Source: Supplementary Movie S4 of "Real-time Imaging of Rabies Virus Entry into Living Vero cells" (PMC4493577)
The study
The authors follow single fluorescently labelled particles of SRV9, a live attenuated rabies vaccine strain, in living Vero cells by time-lapse confocal microscopy, to study how the virus interacts with its host cell.

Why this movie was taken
It follows an individual virus particle at a cell without drug treatment. Virus particles carry the dye Cy5 on their glycoprotein (red). The cells are stained with the lipophilic dye DiO (green), which labels the cell membrane and also, nonspecifically, vesicles inside the cell. Yellow or orange marks overlap of red and green in the image. Virus was added to the cells at 37 °C, and imaging was performed about 10 min after infection. There is one panel, with 28 frames at a stated 13.4 s per frame, so about 6 min in all. No clock or scale bar is visible in the first and last frames.

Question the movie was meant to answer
How do individual virus particles behave over time relative to the cell membrane and the DiO-stained vesicles, and do the stained structures near them change?

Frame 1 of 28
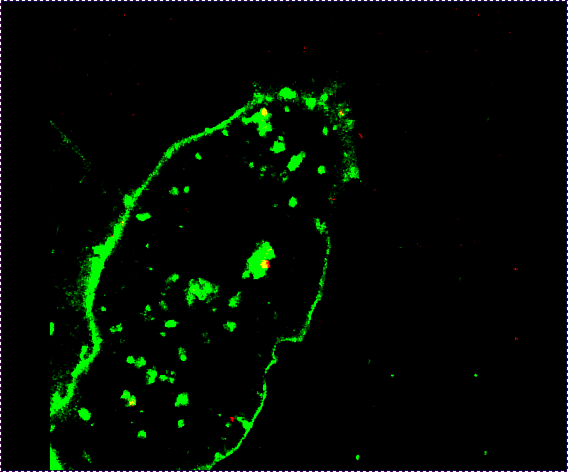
Virus is associated with the internal membranes of this Vero cell, filmed in a series begun about 10 minutes after it met SRV9 rabies virus. In other studies, rabies virus binds surface receptors through its glycoprotein, is taken up mainly in clathrin-coated pits (PMC4963122), and travels into endosomes, where acid drives the glycoprotein to fuse viral and vesicle membranes, releasing the nucleocapsid (PMC3280520). Because Cy5 sits on the glycoprotein, it reports the particle's envelope and cannot by itself show genome release.

DiO outlines the plasma membrane, sharp along the flanks but patchy and ruffled at the upper tip, and stains many vesicles of mixed size, probably including endosomes and lysosomes. A strong Cy5 spot lies at the edge of a large, irregular DiO-stained body deep in the cell, only partly overlapping it. Another coincides with a vesicle cluster just beneath the membrane near the tip, and a weaker one with small vesicles lower down. One Cy5 spot near the lower flank has little DiO around it.

Overlap in one optical section cannot prove that virus is enclosed, since a particle is smaller than the resolution limit. The movie can test whether virus and vesicle move together, separate, or whether the vesicle itself changes.

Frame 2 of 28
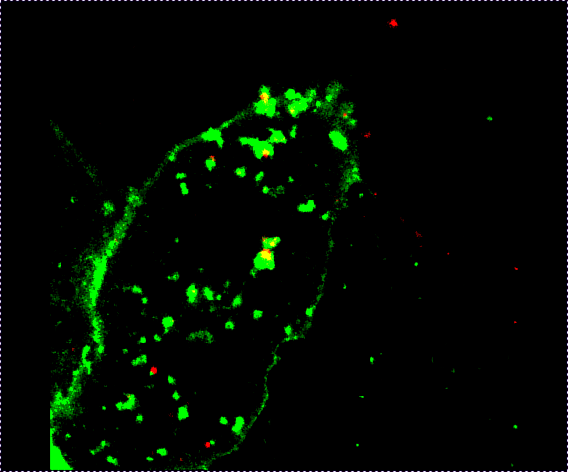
The cell's vesicle population differs almost everywhere from the first image, so this step probably skips time and cannot be read as 13 s of traffic. The flanks shift only slightly while nearly every vesicle lies elsewhere, and the first image of two companion movies jumps in the same way. I therefore treat this frame as a fresh description.

The large DiO-stained body deep in the cell shows two lobes joined at a narrow waist, with Cy5 brightest at that junction and weaker signal on the smaller lobe. Constriction before fission would look like this, but so would two touching vesicles, or one lobed body cut by the optical section.

Cy5 also marks vesicle clusters at the tip membrane and just beneath it, one small vesicle near the upper flank, and two nearly DiO-free spots in the lower part of the cell. None of these can be called arrivals, because no reliable earlier image precedes them. Virus is thus found both with DiO-stained membranes and apart from them, and the following frames can show which of these associations last.

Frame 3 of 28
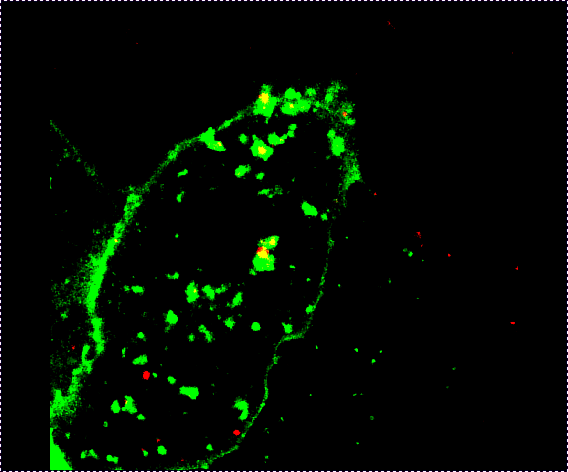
The virus-bearing body deep in the cell has held together: its two lobes are still joined, the waist looks no narrower, and Cy5 stays at the junction. Nothing yet supports fission, which leaves two touching vesicles, or one lobed one, with virus where they meet. Cy5 also stays with the clusters at and beneath the tip.

Near the upper flank, the small vesicle carrying Cy5 is gone from its place, and Cy5 now lies on the DiO-rich patch at the adjacent membrane. That patch has grown by about the area of the lost vesicle, so the vesicle may have moved outward with its virus and docked there, though one step cannot show fusion.

Of the two nearly DiO-free particles, one shifted slightly past a tiny vesicle. The other may have travelled farther toward the lower flank, if it is the same particle. They could be in unstained carriers or on the cell surface.

Several Cy5 spots outside the cell stayed put, and most vesicles can be matched one to one, so stage drift does not explain these moves.

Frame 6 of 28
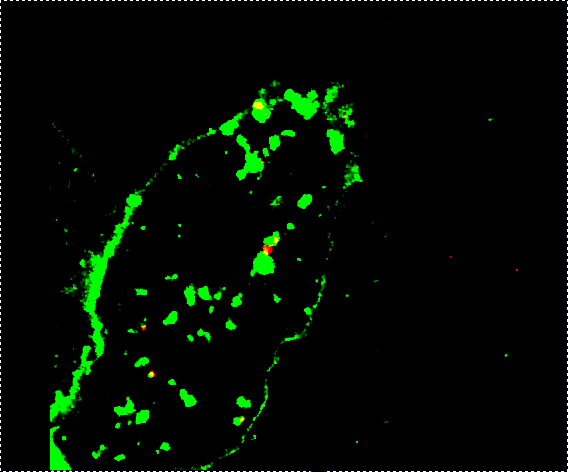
Virus particles that looked DiO-free are now pairing with small vesicles. The lower-flank particle moved mainly along the flank over these 40 s, staying close under the membrane, and met a vesicle, which it now overlaps. The other particle picked up DiO within one frame and has kept it, most likely from the tiny vesicle beside it, which weakens my cell-surface option.

A third particle ran inward from beneath the tip toward the large body, fast and then slower, with a small DiO vesicle just behind it. Directed travel suggests motor-driven transport, and the offset could arise if one carrier moved between scans of the two dyes.

At the large body, the two lobes stay in place but DiO has thinned at the waist, leaving Cy5 bridging them. This revives separation as a possibility, though dim DiO looks suppressed throughout this frame. Beneath the tip, vesicles have gathered into a branched cluster while its strong Cy5 spot shrank abruptly to a speck at the edge; the virus may have left the focal plane, or envelope dye may have dispersed after fusion, which this cannot resolve.

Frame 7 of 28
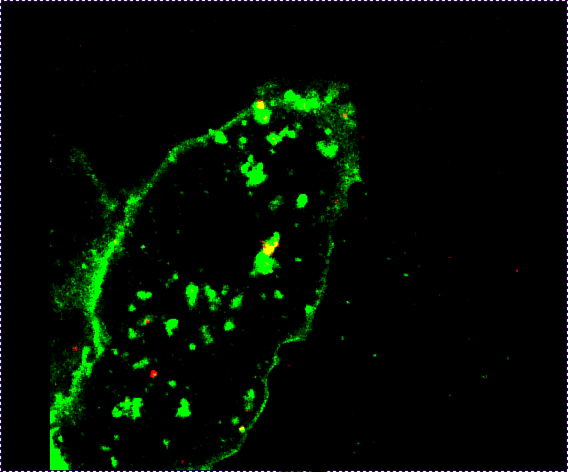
The virus-bearing body has not separated. DiO again runs across the waist, where it now overlaps the Cy5, so the gap I took as possible separation was probably dim DiO falling below display, since the flank membrane has filled in too. The incoming particle and the vesicle behind it are no longer seen beside this body. They may have joined it or left the focal plane together.

Virus-vesicle pairings elsewhere look short-lived. The lower-flank particle has swung back out to the plasma membrane, keeping some DiO while its partner vesicle stays inside, so that meeting was probably contact rather than stable fusion. Another lower particle barely moved yet lost most of its DiO overlap even as dim DiO became easier to see, so its carrier may have moved away or out of focus.

Beneath the tip, the branched vesicle cluster has become more compact, with small vesicles now apart from it, suggesting reversible tethering. Its strong Cy5 spot has not returned.

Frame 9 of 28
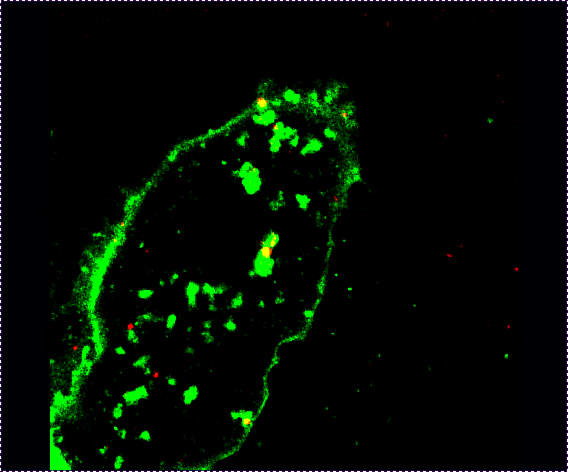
The lower-flank virus has been met again by a vesicle, in two steps that involved both partners. The vesicle, lying just above it beneath the plasma membrane, first slid toward the particle while the particle held still; then the particle closed the gap and came to overlap it. By the end, this vesicle also touches a smaller neighbour. Repeated contact fits endosomes docking transiently, but overlap cannot show fusion or transfer of virus.

Another lower particle left its patch of DiO and moved toward the opposite flank in two successive steps, stopping beside a small vesicle without clearly overlapping it. It could be riding in a poorly stained carrier. The nearby DiO-free particle hardly moved, so the two are behaving independently.

At the tip membrane, Cy5 stayed put while the vesicle beneath it flattened and drew slightly inward, so the virus probably belongs to the membrane site rather than that vesicle. The large body keeps its virus at an intact waist.

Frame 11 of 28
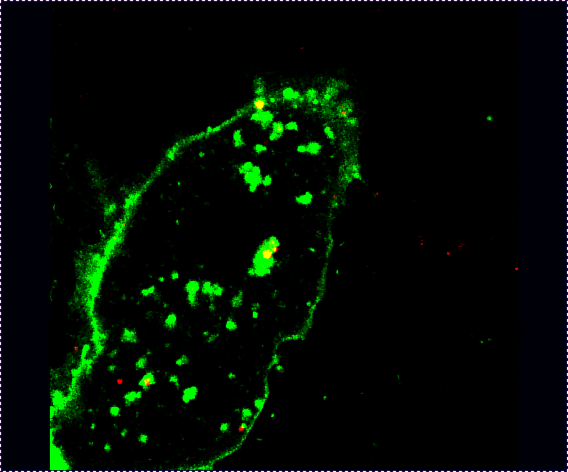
The two lobes of the virus-bearing body now look joined into one. Its smaller lobe first broadened along the Cy5-marked junction, then the waist filled with DiO, leaving a single oval. Membrane fusion between two touching vesicles could do this, but so could closer packing or rotation through the optical section. Cy5 remains inside the outline, with a second spot at the smaller lobe's edge, so the virus has not been lost in the change. The fission I considered early on now looks less likely.

Other pairings keep turning over. The lower-flank particle lost most of its vesicle overlap within one frame as that vesicle pair separated, supporting transient contact. The nearly DiO-free particle deeper in the lower cytoplasm first touched a small DiO spot, then came to overlap a larger vesicle. Its neighbour, if correctly followed, ran to the flank and then turned along it without DiO.

Beneath the tip, the cluster has split into separate vesicles, one still carrying weak Cy5, while the tip-membrane virus stays put.

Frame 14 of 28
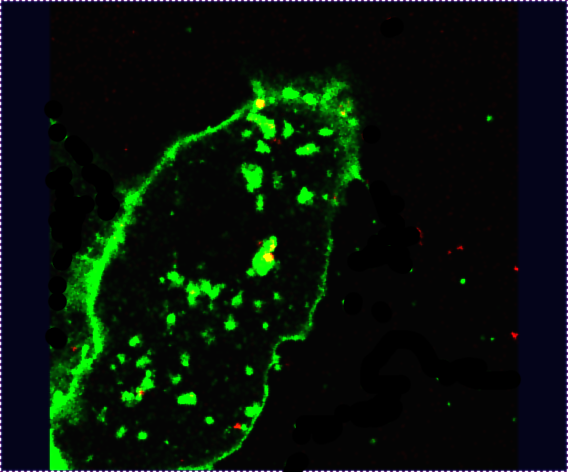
The virus in the lower cytoplasm travelled with its vesicle, then changed position on it. For two frames Cy5 sat well within the DiO-stained vesicle as both drifted slightly. In the last step Cy5 jumped to the vesicle's far end as the vesicle stretched toward its neighbours, leaving virus at the contact. A tubule pulled by motors, or two vesicles meeting, could explain this. The last frame shows dim DiO more strongly and looks smoother, so a continuous DiO bridge is not proof of fusion. A DiO-free particle nearby vanished within one frame, most likely out of focus, though joining this vesicle is possible.

The large body has kept its lobes joined for 40 s, still carrying two Cy5 spots, but a shallow notch still marks the junction. Lasting union favours fusion or tight packing over a brief rotation, and the notch leaves tight packing open.

Beneath the tip, the separated vesicles rejoined within one frame into a branched chain, then reshaped, again suggesting reversible tethering. The tip-membrane virus stayed put, and the lower-flank virus barely moved beside its vesicles.

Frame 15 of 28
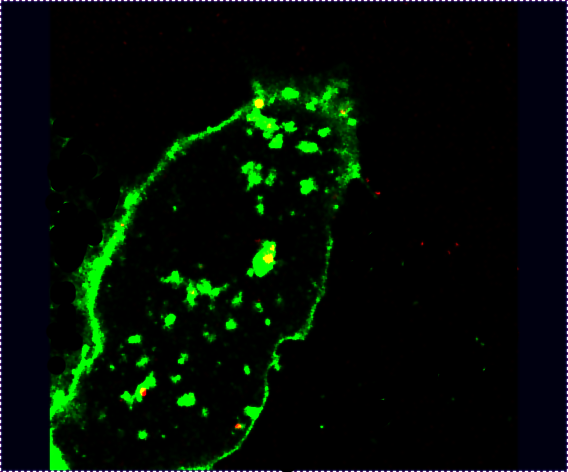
The virus in the lower cytoplasm has stayed where its vesicle touches the neighbours, so last interval's jump led to a position that holds for at least one more frame. Its Cy5 is stronger than in the last frame but still only partly overlaps DiO, and the vesicles remain linked. That weakens a passing crossover and favours virus held at the contact, though it still cannot separate tethering from fusion.

The large body keeps its oval outline and both Cy5 spots. Its main spot lies more fully over DiO, but this change is too small to show inward movement.

Beneath the tip, a vesicle moved up against the branched chain, covering the place where two faint Cy5 specks had been. It may have met them, or they may have left focus. A vesicle group deeper in broke into a more lobed outline, while a nearby vesicle shifted toward the tip, so this traffic is local and uneven. The tip-membrane virus stayed put. The lower-flank particle also held its place, but now overlaps some DiO, possibly from the small vesicle beside it.

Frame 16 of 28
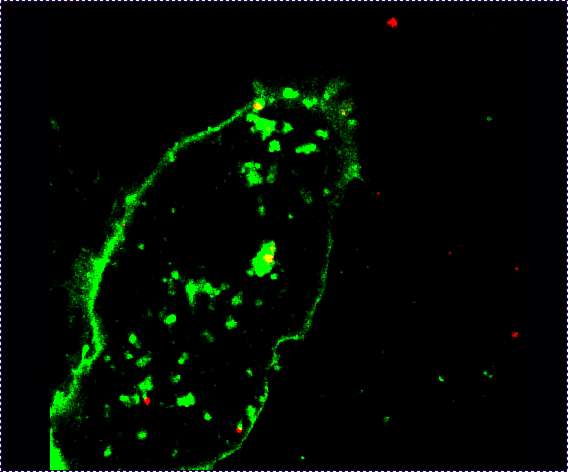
The virus in the lower cytoplasm has come loose from its vesicle junction. The vesicles have separated, and Cy5 now lies just beyond the gap with almost no DiO overlap. The hold I noted last time was therefore brief, and these vesicles were more likely tethered or crowded together than fused. Dim DiO is weaker in this frame, so a thin link could be hidden, but the virus itself has shifted too. It may be in a poorly stained carrier.

By contrast, the large body keeps its oval outline and both Cy5 spots, so its association with virus is far more durable. A small vesicle now lies against its lower edge; it could have docked there, budded off or come into focus. Beneath the tip, the chain has packed into a compact mass with faint Cy5, while a large vesicle nearby faded, probably leaving focus.

The tip-membrane and lower-flank particles barely moved. Bright Cy5 spots outside the cell have reappeared at sites where spots lay in earlier frames, so they are probably virus or aggregates stuck to the dish and moving in and out of focus, rather than drifting in the medium.

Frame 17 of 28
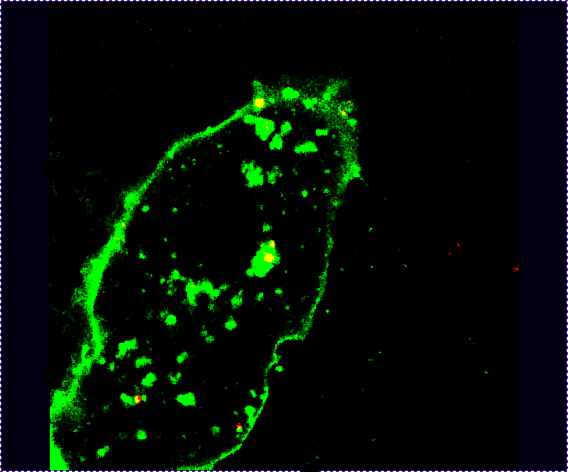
The virus in the lower cytoplasm has gone back to a vesicle within one frame, so last interval's release was short-lived. Its Cy5 shifted sideways into the gap in the vesicle pair beside it and now partly overlaps DiO, while the vesicle above, which it had nearly touched, moved away. Virus and that upper vesicle parting in different directions argues that they were not firmly joined. The particle probably sits in a small carrier that repeatedly docks with its neighbours, although this remains contact, not proof of fusion.

The large body keeps its oval outline and both Cy5 spots. The small vesicle that touched its lower edge is no longer there, and a similar one lies a little farther off, so that contact was probably brief too.

Tip-membrane and lower-flank virus held their places. The brightest spots outside the cell have gone again, as expected if they flicker in and out of focus at fixed sites. Faint Cy5 specks on other vesicles are unreliable, because dim signal is displayed more strongly here.

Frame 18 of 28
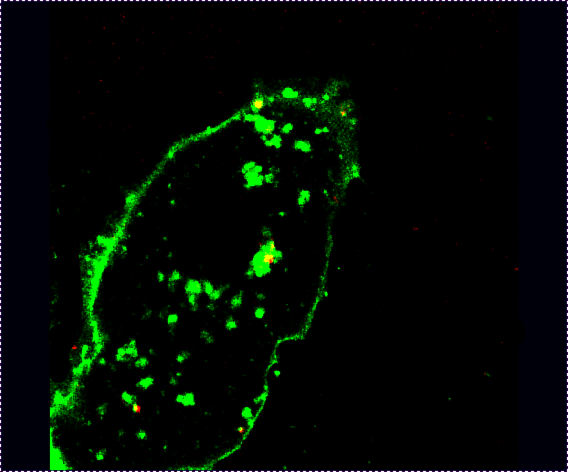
The virus in the lower cytoplasm has moved again, apparently together with DiO-stained membrane. Cy5 left the gap in the vesicle pair and now lies at the end of a narrow DiO extension from one vesicle of that pair, while the other is no longer seen. DiO overlaps the same side of the particle as before, which supports a small carrier travelling with it, still touching or tethered to that vesicle. A tubule pulled from the vesicle could look the same.

At the large body, both Cy5 spots remain, but DiO has receded beside the main one, leaving a notch with some Cy5 beyond it. The two lobes may be showing again, which would favour close packing over complete fusion. Dim DiO is weaker here, so one frame cannot settle this.

The vesicle chain between these sites has broken into separate bodies, probably loosened tethering, though weaker DiO could hide thin links. Tip-membrane and lower-flank virus stayed nearly still.

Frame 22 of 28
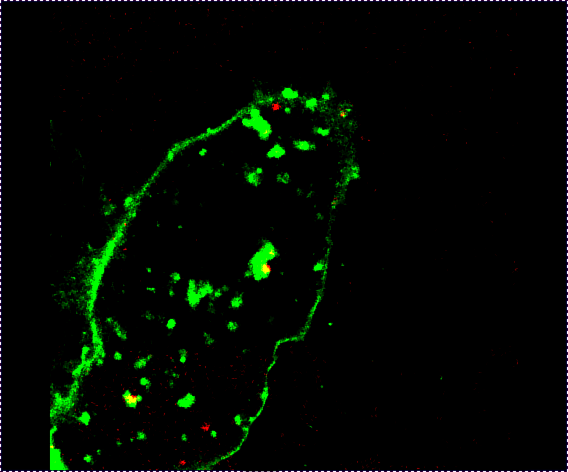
Two virus particles that had stayed at the cell edge have now become mobile. The tip-membrane virus held for most of this interval, shifted slightly onto the vesicle beneath it, then disappeared from its site within one frame as a DiO-free Cy5 spot appeared nearby under the tip. If that is the same particle, it came away from the membrane and vesicle; another particle entering focus is also possible. The lower-flank virus lost DiO, vanished for a frame, and probably reappeared farther inward, first with DiO and then without. Transport in a poorly stained carrier would fit, though the gap leaves its identity uncertain.

The virus in the lower cytoplasm instead moved back onto its vesicle and stayed overlapping it, its Cy5 now spread across the DiO, a more lasting contact than before.

In the large body, two lobes were visible again for several frames before broadening together, so the lasting fusion I favoured now looks less likely than close packing. Its main Cy5 spot slid gradually from the waist along the larger lobe, unless the body rotated.

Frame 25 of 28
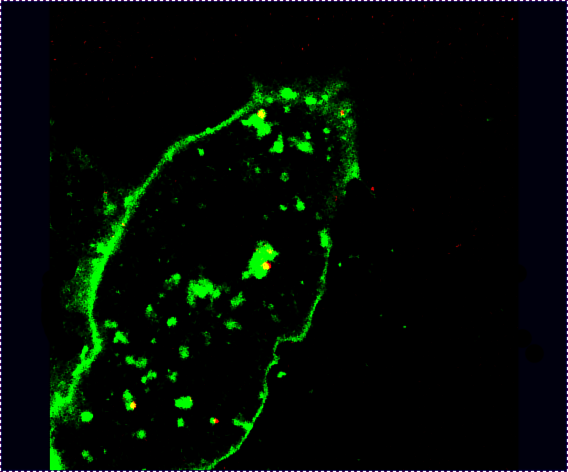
The virus that probably left the tip membrane has joined a vesicle. Over 40 s its Cy5 spot moved inward in one quick step and gained DiO, then shifted little as overlap increased. It now sits on the vesicle beneath the tip, fully overlapping DiO. A small carrier docking there would look like this, though uptake into the vesicle cannot be told apart.

Between there and the large body, the vesicle cluster that assembled early in the movie has faded to a few small remnants. Neighbouring vesicles stayed visible, so it probably dispersed or left the focal plane locally.

The lower-flank virus coincided with a small vesicle, lost DiO as it shifted, then regained it on one side only. It probably travels beside a small vesicle, or in a carrier that slips in and out of focus.

In the lower cytoplasm, virus remains bound but compact at one end of its narrowing vesicle. The wider Cy5 seen in the last two frames of the previous interval was therefore temporary; better focus or a second particle passing through could explain it, and it does not show glycoprotein dispersing.

The large body keeps both Cy5 spots in place, supporting lasting association, and the small DiO-stained protrusion at its lower end persists.

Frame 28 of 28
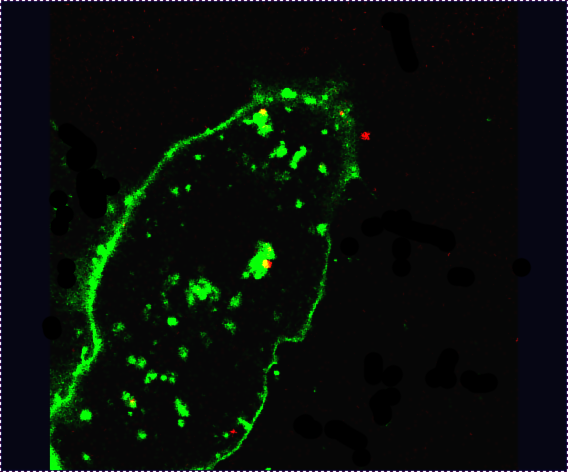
By the end, virus on the larger DiO-stained bodies is staying put while the lower-flank particle keeps moving. That particle made a fast step toward the plasma membrane without visible DiO, then slowed as a tiny DiO vesicle touched it and fell slightly behind. This weakens my idea of one vesicle travelling with it; a poorly stained carrier meeting successive vesicles is likelier.

The recaptured virus beneath the tip stayed at the membrane-facing end of its vesicle as the vesicle reshaped, favouring attachment or docking over a passing encounter. In the lower cytoplasm, virus also held its place while the DiO around it became patchier. The large body kept both Cy5 spots and its protrusion, which did not visibly detach.

Nearby vesicles still elongate, round up and change contacts. Over about six minutes, then, some virus associations last while others turn over, but neither membrane fusion nor genome release is established here.

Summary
SRV9 in this Vero cell associates with a restless population of DiO-stained vesicles, probably mostly endosomes and lysosomes. In other studies, rhabdoviruses enter by endocytosis and fuse in acidified endosomes (PMC3280520). Frame 1 resembles frame 28 about as closely as consecutive frames resemble each other, and barely resembles frame 2, so it is probably a late image placed first. I therefore take the sequence as frames 2–28, about 13–362 s.

Virus stayed with the large deep body throughout. Its lobes looked merged from about 134 s, with a shallow notch, but two lobes showed again between about 228 and 268 s, favouring close packing. Virus in the lower cytoplasm overlapped a larger vesicle by 134 s, came off at 201 s, then rebound by 214 s and stayed. Tip-membrane virus held until about 270 s; probably the same particle then moved inward and settled on a vesicle by 322 s. The lower-flank particle met vesicles repeatedly, for about 40 s at most. A vesicle cluster between tip and large body assembled by 67 s, as a strong Cy5 spot there was lost, and faded by about 308 s.

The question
The movie answers this partly. Individual particles behave differently: some remain with a DiO body (large body, frames 2–28), some change partners (lower cytoplasm, frames 4–22; lower flank, frames 6–28), and one probably left the tip membrane for a vesicle (frames 21–25). Nearby vesicles do change, elongating, clustering, separating and altering contacts. Vesicles without detectable Cy5 do this too, so the changes cannot be attributed to virus. With one optical section, 13.4 s steps and variable dim signal, particle identity, enclosure and membrane fusion remain uncertain. Cy5 on the glycoprotein cannot show genome release.

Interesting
First, a weak Cy5 spot on the ruffled membrane, on the opposite side of the tip from the virus that later left, stays nearly fixed in every frame. It may be bound virus awaiting uptake or stalled there. Its immobility is fairly certain, its state is not. A pH-sensitive envelope dye and clathrin imaging would test this.

Second, the large body carries two Cy5 spots throughout, holding virus far longer than small vesicles do. It may be a late endosomal collection site; I have low confidence in that identity. Rab7 and LAMP1 markers with fast three-dimensional imaging could test it and distinguish fusion from packing.

Third, virus often moves with little DiO, then meets vesicles. Poorly stained carriers are plausible, with moderate confidence, but focus loss could mimic them. In the study's companion movie of a nocodazole-treated cell (S7), tracked Cy5 spots made no long steps, whereas about 5% of steps in its untreated partner (S6) were long. This fits microtubule-dependent movement, though it compares single cells. Rab5 labelling and volumetric tracking would test carrier identity.

